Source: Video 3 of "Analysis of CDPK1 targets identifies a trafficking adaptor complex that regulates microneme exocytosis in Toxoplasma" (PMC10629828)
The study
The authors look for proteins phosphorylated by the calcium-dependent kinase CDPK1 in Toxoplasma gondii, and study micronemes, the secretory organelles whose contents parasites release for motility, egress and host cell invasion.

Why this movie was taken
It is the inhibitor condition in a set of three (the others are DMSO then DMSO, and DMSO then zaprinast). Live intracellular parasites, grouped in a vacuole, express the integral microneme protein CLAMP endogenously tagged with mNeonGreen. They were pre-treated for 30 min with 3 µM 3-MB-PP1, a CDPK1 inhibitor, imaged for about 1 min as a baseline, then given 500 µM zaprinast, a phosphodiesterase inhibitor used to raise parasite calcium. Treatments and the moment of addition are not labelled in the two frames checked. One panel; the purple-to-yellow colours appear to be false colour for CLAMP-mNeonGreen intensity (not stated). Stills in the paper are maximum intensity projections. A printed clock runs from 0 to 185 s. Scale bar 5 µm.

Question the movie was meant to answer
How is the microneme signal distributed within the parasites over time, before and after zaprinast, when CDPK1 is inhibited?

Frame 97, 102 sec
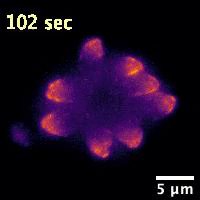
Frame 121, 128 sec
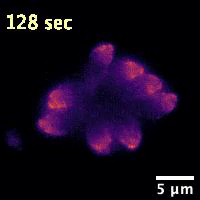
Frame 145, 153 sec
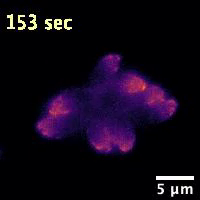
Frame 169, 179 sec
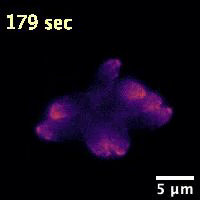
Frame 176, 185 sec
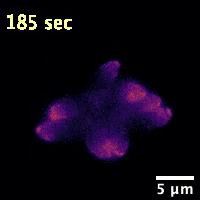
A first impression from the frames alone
Two-phase vacuole movement without egress: apices first push outward, then the rosette is drawn inward. Seen: from about 83 to 115 sec the isolated parasite's apex advances about 1 µm outward and the outermost parasite of the trio advances by 1.5-2 µm. Between about 115 and 128 sec the direction reverses. By 185 sec the isolated apex has come back past its starting place, roughly 3 µm inward of its furthest point, while the rosette ends shorter along one axis and longer along the other. No parasite exits. According to the earlier notes, caps in the uninhibited zaprinast movie gather at 83-96 sec and that rosette breaks up from 115-128 sec, so both phases here start close to those steps. Inference: the early outward push could be CDPK1-independent parasite activity (conoid movement, weak motor activity, vacuole swelling), and the later inward phase could be host contraction or retraction. One zaprinast-driven host contraction could also cause both.

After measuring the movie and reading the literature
Blocked parasite cluster narrows without escaping
In one Toxoplasma cluster whose escape enzyme was blocked before an escape-triggering drug was added, two of eight parasites moved outward and the cluster outline then shrank by about a fifth with no parasite leaving; the cause is untested.

What is missing comes first: no inhibitor-plus-DMSO movie, no host marker, no z data and only one inhibitor vacuole. Cause therefore cannot be settled.

Toxoplasma normally leaves its host within a minute or so of zaprinast. Here CDPK1 was inhibited and 0 of 8 parasites leave, yet the cluster changes shape. I recovered the 30 real images and tracked all eight apical caps.

Through the baseline the rosette is nearly rigid. From about 89 s, 2 of 8 parasites, the outermost of the trio and the lower-left one, advance about 1 and 0.8 µm. The isolated parasite featured by the first reader advances under 0.2 µm relative to its neighbours; the rest is a shift of the whole rosette. This early phase is weak evidence: the same tracker wanders by up to 0.76 and 1.04 µm for single caps in the two DMSO movies, although their outlines do not expand 7%.

The later phase is solid as a shape change. After 115 s one axis shrinks by 21% and outline area ends about 20% below baseline. 4 of 8 apices move inward by 1.2-1.8 µm, while the lower-left one stays out. The cluster also drifts about 2 µm, so the claimed 3 µm retraction is about half drift.

0 of 2 DMSO movies contract like this. In video 1 a field jump of about 1.1 µm altered the outline by only about 3%. Of three zaprinast movies without CDPK1 inhibition, 1 contracts about 21% before exit (video 5), 1 contracts about 5% (video 2) and 1 does not contract (video 9). So contraction is not a regular zaprinast response.

The first reader missed a dim body outside the cluster. It is nearly still until 115 s, then slides sideways about 1.8 µm in three images as narrowing begins, while the nearest cap moves about 0.3 µm. Something outside the vacuole moves too. I infer deformation of the host cell or its attachments, at about 40%. Against this, the body moves away rather than inward, and fine detail is lost during narrowing while it increases in controls, which favours tilt or focus change (25%). Parasite rearrangement (20%) and handling flow (15%) also remain.

The paper reports only blocked microneme relocalization, and its second still, at 1:49, precedes the contraction. The nearest result I opened is that CDPK3-null parasites rearrange slightly and extend conoids inside an intact vacuole. What is left as new is the narrowing, in one vacuole.

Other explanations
1. Tilt or rounding of the rosette in z, foreshortened by projection, with or without focus loss (about 25%). For: two lower caps come to overlap; fine-detail index falls from about 0.185 to 0.165 between about 115 and 154 s. Against: the long axis is kept and one cap stays out. Not excluded; can coexist with the favoured explanation.
2. Parasite rearrangement within an intact vacuole (about 20%). For: 2 of 8 advance in phase 1 while the rest do not; linear-fit residual grows from 0.05 to 0.34 µm; CDPK3-null parasites do this after ionophore (PMC3514314). Against: motion of the outside body.
3. Fluid flow, lifting or field drift from drug addition (about 15%). For: shifts occur at addition in these movies, the rosette drifts about 2 µm, and the outside body may be swept along. Against: deformation starts about 30 s after addition; video 1's jump left shape nearly unchanged.
4. Bleaching or threshold effect: rejected for phase 2. Threshold-independent tracks agree, and DMSO movies lose similar or more signal (main 1460 to 328, video 1 1273 to 309, video 4 2270 to 240) without such shrinkage; at the lowest threshold bleaching could account for about 5%.

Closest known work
Nearest: PMC3514314 (passages opened): CDPK3-null parasites given ionophore 'slightly rearranged and extended conoids only within a limited space' with the vacuole membrane apparently intact. Same: calcium-stimulated, egress-blocked vacuole with small movements. Differs: CDPK3 not CDPK1, ionophore not zaprinast, no contraction in the passages read. Left as new: the roughly 20% narrowing, in one vacuole.
PMC10653799 (opened): 3-MB-PP1 with zaprinast-stimulated egress; endpoint is egress, no vacuole shape in the passages read.
PMC7763550 (opened): summarises a host GNAQ-PKC-calpain cascade weakening the host cytoskeleton in Toxoplasma egress, and shows host actin collapse at Plasmodium liver-stage exit; a host role is plausible but this is not the same event.
PMC4850295 (opened, a check, no match for contraction or swelling; abstract): zaprinast raises parasite calcium through PKG.
PMC11731718 (abstract only): vacuole rounding-up in Plasmodium falciparum egress.
PMC9113570 (abstract only): vacuole acidification before egress.

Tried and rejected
A raw brightness threshold on colour images failed (caught the frame edge) and was replaced by inverting the colour map. Whole-field drift as sole cause: rejected for phase 2. 'All apices push out, then all retract': rejected, 2 of 8 advance clearly and 4 of 8 move in by over 1 µm. Gliding of the outside body: unlikely, since it moves sideways, but it is dim and near the frame edge. Cap tracking in videos 2, 4 and 5 was noisy (minimum correlations 0.83, 0.84, 0.72), so outline area is used there. Videos 6-8 not opened (limit of 5).

